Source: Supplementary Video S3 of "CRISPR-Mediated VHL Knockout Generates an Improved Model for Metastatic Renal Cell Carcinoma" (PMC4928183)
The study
The authors use lentiviral CRISPR/Cas9 to knock out the tumour suppressor VHL in RENCA cells, a mouse renal cell carcinoma line, and compare these cells (RVN) with control cells (RC) in shape, growth, movement and spread in mice. RC cells received guide RNAs against Renilla luciferase, as vector controls.

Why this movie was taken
It is the control half of a pair of scratch assay movies, RC and RVN. Cells were plated in a 6-well dish and the next day a scratch was made through the layer with a 10 µl pipette tip. Single panel, phase contrast, 10X, no fluorescent marker shown. One image every 15 min for 18 h (73 frames). No clock or scale bar; the delay between scratching and the first frame is not stated.

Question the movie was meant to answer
How do the control cells at the edges of the scratch behave over time, and does the width of the open area change?

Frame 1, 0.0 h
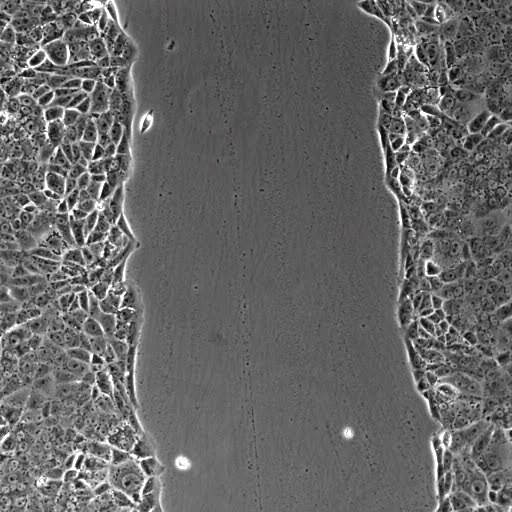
The system is a sheet of RENCA cells, kidney carcinoma cells that still hold together as an epithelium, suddenly given free space on one side. Behind both margins the cells are polygonal and packed edge to edge, with nuclei and nucleoli visible, as expected of cells joined by cadherin contacts and anchored to the dish through integrins. In other epithelia, losing neighbours releases crowding and triggers Rac-driven actin assembly at the free edge. Cells there extend lamellipodia and pull on the substrate, and their junctions pass that pull to the rows behind. The assay asks how well these VHL-intact control cells do this, as the baseline for the knockout.

At present the sheet is wounded but has barely begun to respond. The gap spans about half the field and is almost free of cells. Most edge cells lie stretched along the margin with a smooth, bright border, which suggests a thick, contracted edge, perhaps under actomyosin tension. A few have begun to spread: one stretch of the left margin has a thin, flat rim, probably an early lamellipodium, and nearby cells form a pointed projection. In the gap, one spindle-shaped cell appears attached, while two round, bright cells are probably loosened by the scratch.

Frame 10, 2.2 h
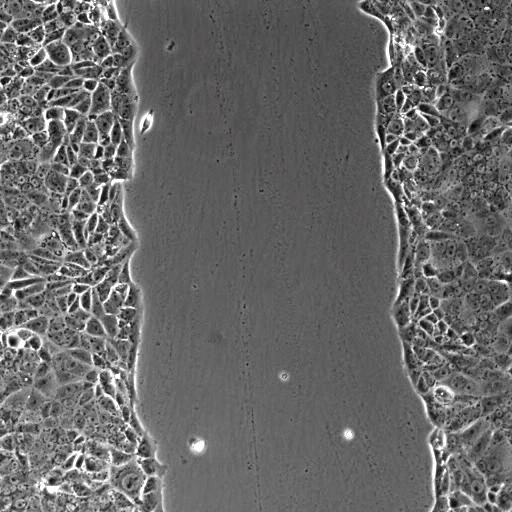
The sheet has started to move, but slowly and unevenly. Most of the right margin has crept into the gap by about an eighth of a cell width, while most of the left gained less, so the opening has narrowed by only about 2%. The edge advances as a joined front: neighbouring cells stay in contact, the border stays smooth and bright over most of its length, and no cell breaks away.

Sharp steps have appeared on both margins, because edge cells drew in rather than because others ran ahead. On the left, above the pointed projection, a flat edge cell became thick and bright between 0.5 and 0.75 h, and by 2 h its corner had withdrawn, leaving a notch with a bright wall. On the upper right, a small wedge-shaped edge cell shrank between 0.5 and 1.5 h and kinked the border. Contraction or rounding before division could explain either; I cannot identify daughters.

One of the two round cells I called loosened is attached: it put out a thin fan by 0.5 h, and its body jumped toward that side between 1.5 and 1.75 h. The other stays round. Deep in the left sheet, a cell lost its visible nucleus at about 1.75 h and was rounded by 2 h, as cells do on entering mitosis.

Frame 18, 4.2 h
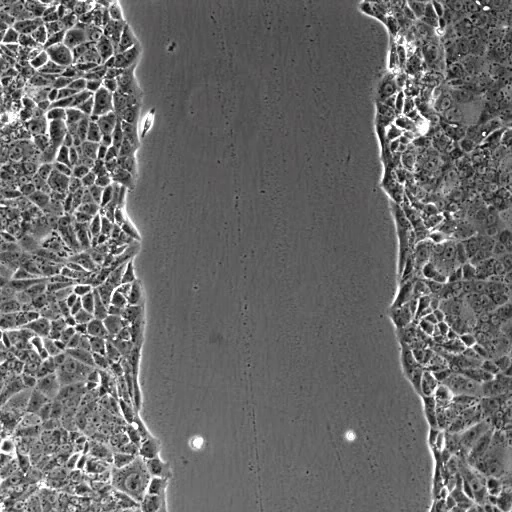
The sheet keeps closing the gap very slowly, and both margins now contribute about equally: allowing for a slight drift of the field, each gained roughly a tenth of a cell width in two hours. The opening is 3 to 4% narrower than at the start. Neighbours stay joined, and no cell has broken away as a leader.

The sharp steps on both margins have softened, probably because cells beside each recess spread into it while tension along the shared edge straightens the border. On the left, cells behind the pointed projection lie elongated toward it, which fits pull passed back through junctions, though they already lay that way at 2.2 h.

Behind the front, cells appear to be dividing. The rounded cell deep in the left sheet gave way by about 3.25 h to two darker bodies beside a bright cleft, probably daughters. Behind the upper right margin, another rounded cell pinched into a figure of eight at 3 h and was two bodies by 3.25 to 3.5 h, which fits cytokinesis.

In the gap, the cell that had put out a fan is round again, so its spreading did not last. The spindle-shaped cell stays put as the left margin nears it.

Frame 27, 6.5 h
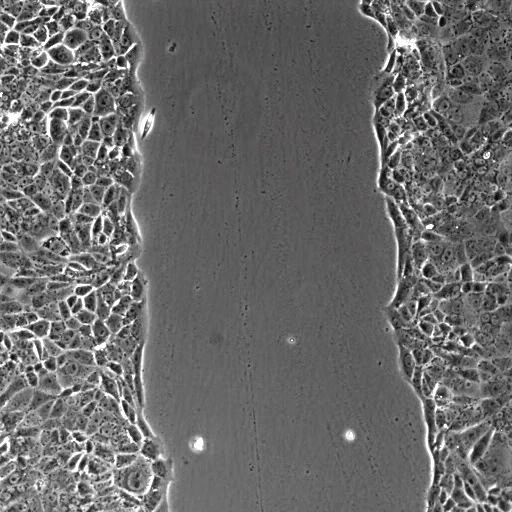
The sheet is still closing slowly, and its clearest change is repair of its own outline. On the left, cells lining the recess above the pointed projection moved forward while the tip barely advanced, so the notch became shallower and its steep, bright border softened, mostly by about 5.5 h. This continues the smoothing already described. It fits spreading into the recess combined with tension along the shared edge, though the movie cannot separate the two. Elsewhere both margins gained only a small fraction of a cell width, some stretches nothing, so the gap remains wide open.

The front stays joined and no leader cell has emerged. Bright bodies that appeared in the gap for single frames were probably drifting cells, not migrants. The spindle-shaped cell remains separate beside the margin, and the two round cells have not respread.

A short way behind the left margin, a cell probably divided. It rounded into a dark body with a bright border by 4.5 h, was brightest at 5 h, and by 5.5 to 5.75 h had been replaced by darker bodies around a bright, lozenge-shaped cleft, which narrowed to a thin seam by 6.5 h. Respreading daughters would explain this better than death with shedding, since no fragments were left, though without a nuclear label it is not proven.

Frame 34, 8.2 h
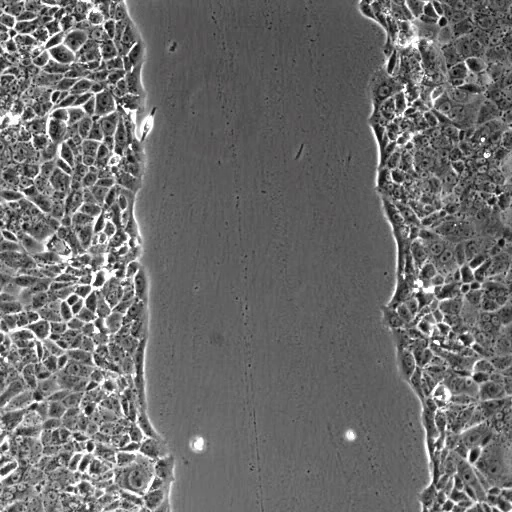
The sheet keeps advancing as a joined front, and both margins contribute. The right margin crept forward along its upper stretch, where a nucleated edge cell spreads flatter, and at its lowest part; its middle concave stretch, lined by thin cells stretched along a bright border, hardly moved. The left edge gained a similar small fraction of a cell width, so the gap is only slightly narrower. This fits slow local spreading, with tension probably restraining the stretched segments.

The left margin has come up against the spindle-shaped cell, which stayed put. Their bright borders now merge, so whether they have formed a junction is unclear.

Behind the left margin, about halfway down, a cluster of cells brightened from about 7.5 h and stayed bright; within it one cell had drawn into a compact, dark body with thick bright borders by 8.2 h. A cell behind the concave right edge did the same from about 7.8 h and was very bright by 8 h. Both look like the cells that seemed to divide earlier, so mitotic rounding is the likeliest reading, although crowding or death with extrusion could also thicken cells and no daughters can be identified yet.

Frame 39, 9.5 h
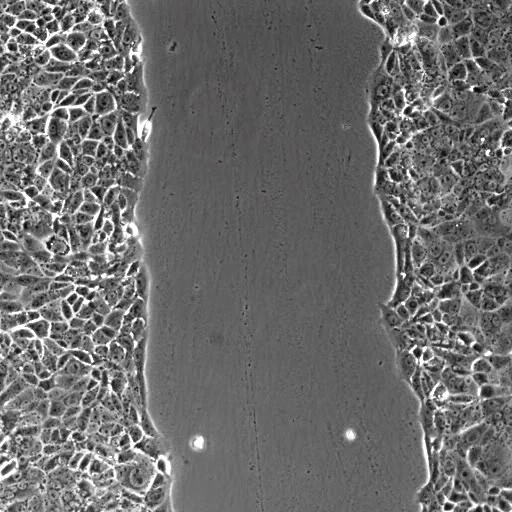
The sheet is still creeping forward as a joined front. Both margins gained only a small fraction of a cell width over 1.3 h, with no leader cell, so the gap remains wide open. The left edge has advanced around the spindle-shaped cell, which now looks narrower and largely drawn into the border; a junction is still unproven.

The faster changes are in single cells behind the margins, and several look like divisions. The bright body behind the concave right edge resolved by about 8.8 h into two dark bodies on either side of a bright seam, probably daughters, and the seam faded by 9.5 h. On the left the bright cluster broke into small patches between about 8.8 and 9.2 h, its outcome unclear, while just beside it a dark, compact cell became two between 9 and 9.2 h. Division therefore adds cells to the sheet while it advances.

Some left edge cells are now rounding: one in the middle recess went from a bright rim at 9 h to a compact bright body by 9.5 h, and another did so near the lower corner. Mitotic rounding would fit best, given the divisions behind them, though weakened adhesion is possible; either would probably pause protrusion locally. The two round cells in the gap have not respread.

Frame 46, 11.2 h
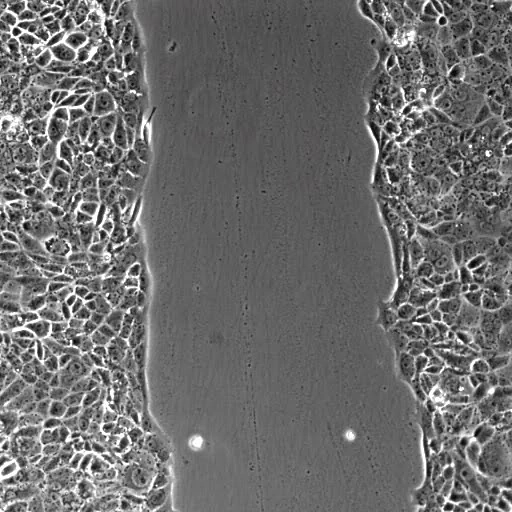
The edge cells that rounded up have settled back into the sheet, most probably by dividing. In the middle recess, the cell stayed round until about 10.2 h; by 10.8 h two bodies lay in its place, a thin spindle stretched along the margin and a small dark cell just behind it, and both were still there at 11.2 h. The lower-corner cell broke its round outline at 10 to 10.2 h, and by 10.5 h a compact dark body and a thinner one lay on either side of its former position. About an hour of rounding followed by two bodies fits mitosis and cytokinesis, although chromosomes are not labelled. Neither cell was released into the gap, so division at the margin did not break the front.

Meanwhile both margins kept creeping forward together by similar small amounts. On the right, the gain was clearest along the upper stretch, where a thin rim suggests lamellipodial spreading, and near the lower end; the lower part of its bright, concave middle barely moved, still consistent with restraining tension. The gap narrowed by under 2% of its starting width, with no leader cell, and the two round cells in it still have not respread.

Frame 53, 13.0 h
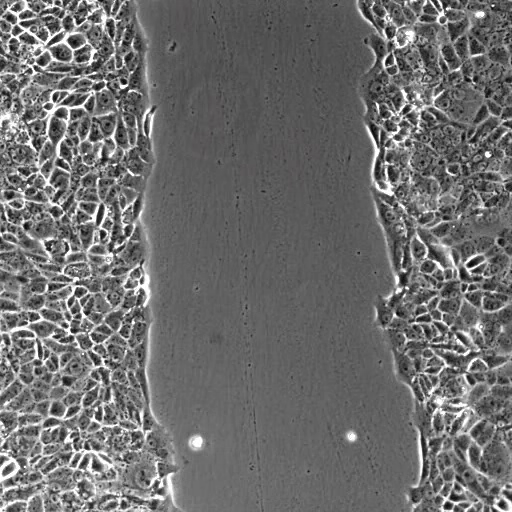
The sheet's joined advance continues, but the main event is the apparent breakup of an edge cell. At the lower end of the concave right margin, a thin, stretched cell thickened into a bright strip between 11.5 and 12 h, broke into bright beads by 12.5 h, and had dwindled to a few fragments by 13 h. This fits apoptosis with blebbing better than mitosis, though death is not labelled here. Its neighbours kept the border closed, so no gap opened in the front.

Behind that stretch, a large flat cell with two nuclei, easily seen until 11.5 h, lost both nuclear outlines by 11.8 h. It then darkened along its middle and gained bright borders while staying broad. Breakdown of both nuclear envelopes on entry into mitosis would explain this.

Other edge cells thickened on the right above the concavity, where a dark body rounded from 12.2 h, in the left edge just below the former projection, where a bright edge cell had a waist by 13 h, and at the lower left corner, where the border pulled back into a small notch beside a pointed cell. At the upper right a pointed edge cell and a smooth arc below it were distinct by about 12.2 h.

Both margins gained only slightly, most visibly along the upper and lowest right, and no leader emerged. The two round cells remain unspread.

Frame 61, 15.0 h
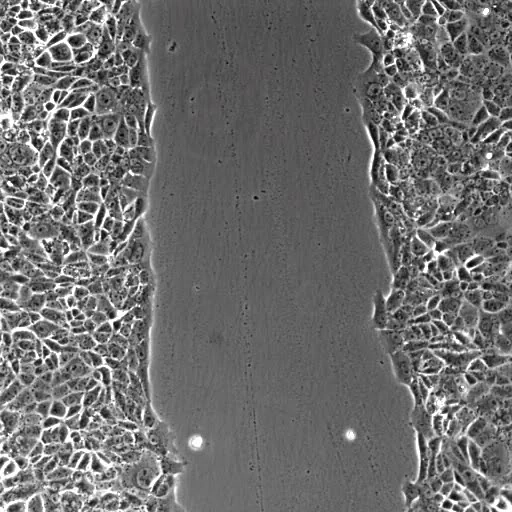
The sheet is still creeping forward as a joined front, while cells just behind both margins divide. Behind the concave right margin, the large cell that had lost its two nuclei kept its shape until about 14 h. At 14.2 h a bright, star-shaped cleft opened in its place with dark bodies on either side, and by 15 h these lay apart, so it most probably completed a long mitosis, about 2.5 h after its nuclei vanished. A smaller neighbour rounded by 14 h and was itself split by a bright cleft by 15 h.

Behind the left margin the sequence is clearer. A cell became compact and dark by 13.5 h, held a darker bar, probably its metaphase plate, until 14.2 h, lengthened at 14.5 h, and by 14.8 h was two bodies flanking a bright cleft.

Edge cells behaved similarly. The one above the right concavity was two bodies by 13.5 h, and the thickened left one lost its brightness by 13.8 h, perhaps also by dividing; the border stayed closed. Fragments of the dying edge cell cleared, while neighbours line that stretch.

Pointed projections lengthened at the upper right and lower left. The upper one flanks a scalloped arc, probably tension between anchored points. Both margins gained slightly, narrowing the gap by only a few per cent, with no detached leader; the two round cells remain unspread.

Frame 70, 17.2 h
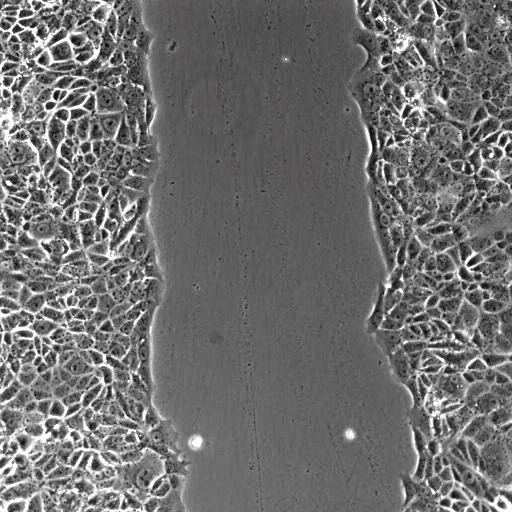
The sheet still advances as a joined front, and a new local bulge has formed halfway down the left margin. There, edge cells pushed a soft, thin rim forward from about 16 h, clearest by 17 h, while the smooth, bright stretch below barely moved. Since about 13.2 h, when the thickened edge cell there resettled, this stretch has moved at about a tenth of a cell width per hour, some three times faster than before. Lamellipodial spreading held back below by edge tension would fit, though actin and myosin are not labelled.

On the right, the lower end of the scalloped arc has grown into a second point, so the arc now hangs between two protruding cells, which supports tension between anchored points. In other epithelial sheets, convex edges favour lamellipodial crawling and concave edges purse-string contraction [PMC12527913]. Further down, a projecting cell has stretched along the edge with its lower tip reaching into the gap.

Behind both margins, the new daughters are respreading. On the left, the two cells beside the star-shaped cleft lengthened by 15.5 h and lay flat by about 16.5 h, with only a thin seam between them; on the right, the cells around the larger cleft had become ordinary polygonal cells by then. The gap narrowed only slightly and remains wide open; no cell has broken away, and the two round cells remain unspread.

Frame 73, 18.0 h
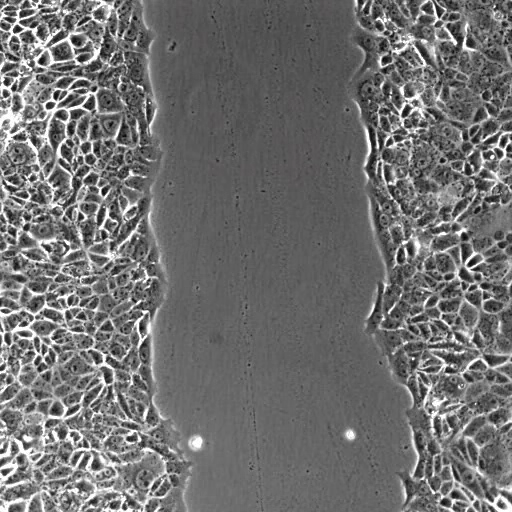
The sheet ends the movie still advancing slowly as a joined front. The rim of the bulge on the left crept forward slightly, while the smooth stretch below held its line, again fitting local spreading beside an edge under tension.

Where the two meet, an edge cell changed shape quickly: it was thin and flat at 17.5 h, but by 17.8 h it had thickened, with bright borders, and it stayed so at 18 h. Early mitotic rounding would fit, since several earlier cells appeared to divide after such a change, but one apparently died, so its fate is open. Two adjacent cells behind the right margin also darkened and gained bright borders from 17.5 h.

The scalloped arc still hangs between its two points, and the round cells remain unspread. Over 18 h each margin gained about one cell width, and the gap went from about half the field to a little over two-fifths. Cells in both sheets are now more compact and bright-bordered than at 0 h, which suggests thickening and crowding as divisions add cells. These probable control cells therefore close the gap slowly and collectively, with no cell seen to break away from the front; any effect of VHL needs the knockout movie.

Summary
The cells behave as an epithelium that moves by spreading at its free edge while neighbours stay joined. At 0 h most edge cells lay stretched along smooth, bright borders, probably under contractile tension, with only local thin rims. By 2.2 h both margins were creeping forward, the right more evenly, while edge cells that drew in left sharp steps. Recesses then filled and the outline smoothed (to about 6.5 h). By about 9.5 h the left sheet had reached and largely drawn in a stationary spindle-shaped cell.

Cells divided throughout, at the edge and behind it. Two left edge cells rounded at about 9.5 h and were each two bodies by about 10.8 h; a cell behind the left margin showed a plate-like bar and then two daughters (13.5–14.8 h). One right edge cell instead broke into fragments between 12 and 13 h, probably by apoptosis. None of this opened the front. The upper right margin formed points and a scalloped arc from about 12 h, and the left a bulge by 17 h, as if spreading and edge tension competed locally. Actin, myosin, junctions and chromosomes are unlabelled, so these mechanisms are inferred.

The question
Control edge cells advance slowly as a connected front, with small protrusions and no cell seen to break away. The gap narrows but never closes: averaged along the margins, it lost about 5% of its starting width by 6.5 h, 7% by 9.5 h, 13% by 15 h and 16% by 18 h, a gain of about one cell width on each side. Both sides contribute about equally, unevenly along their length. Cells several rows back moved much less than the edge, especially on the left, so spreading near the front probably supplies much of the gain. The answer is partial for control cells generally, since this is one field and division may contribute. The file match is well supported: unscratched control cells in the same study form tight islands like this sheet, while the other scratch movie shows spindly cells entering the gap singly. Any effect of VHL loss on closure needs that movie to be measured.

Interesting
1. Scalloped edges. An arc hangs between two points on the upper right margin (clear from about 12 h, with the second point by 17 h), suggesting an actomyosin cable between adhesions; in MDCK sheets, concave edges favour purse-string contraction [PMC12527913]. The shape is clear; the cable is a moderately confident guess. Label actin, phospho-myosin and paxillin, cut the arc by laser and measure recoil, or inhibit ROCK.

2. Division within a moving front. Edge cells round for about an hour, become two and stay in the border. On the left, the stretch where an edge cell thickened and resettled by about 13.2 h then advanced about three times faster, while the stretch below did not. Behind the right margin, a cell with two nuclei took about 2.5 h from losing their outlines to splitting. The shape changes are clear; a link between division and faster advance is speculative. Image H2B-fluorescent cells with a caspase reporter, and block proliferation to see how much division drives closure.

3. A giant cell carried with the sheet. Behind the lower left margin, one cell with a very large nucleus persists from 0 to 18 h and shifts toward the gap by about 0.4 of a cell width, less than half as far as the edge beside it. It may be polyploid and pulled or pushed by neighbours. Its size and shift are fairly certain, the rest speculative. Measure DNA content, and map sheet velocity and traction around such cells.

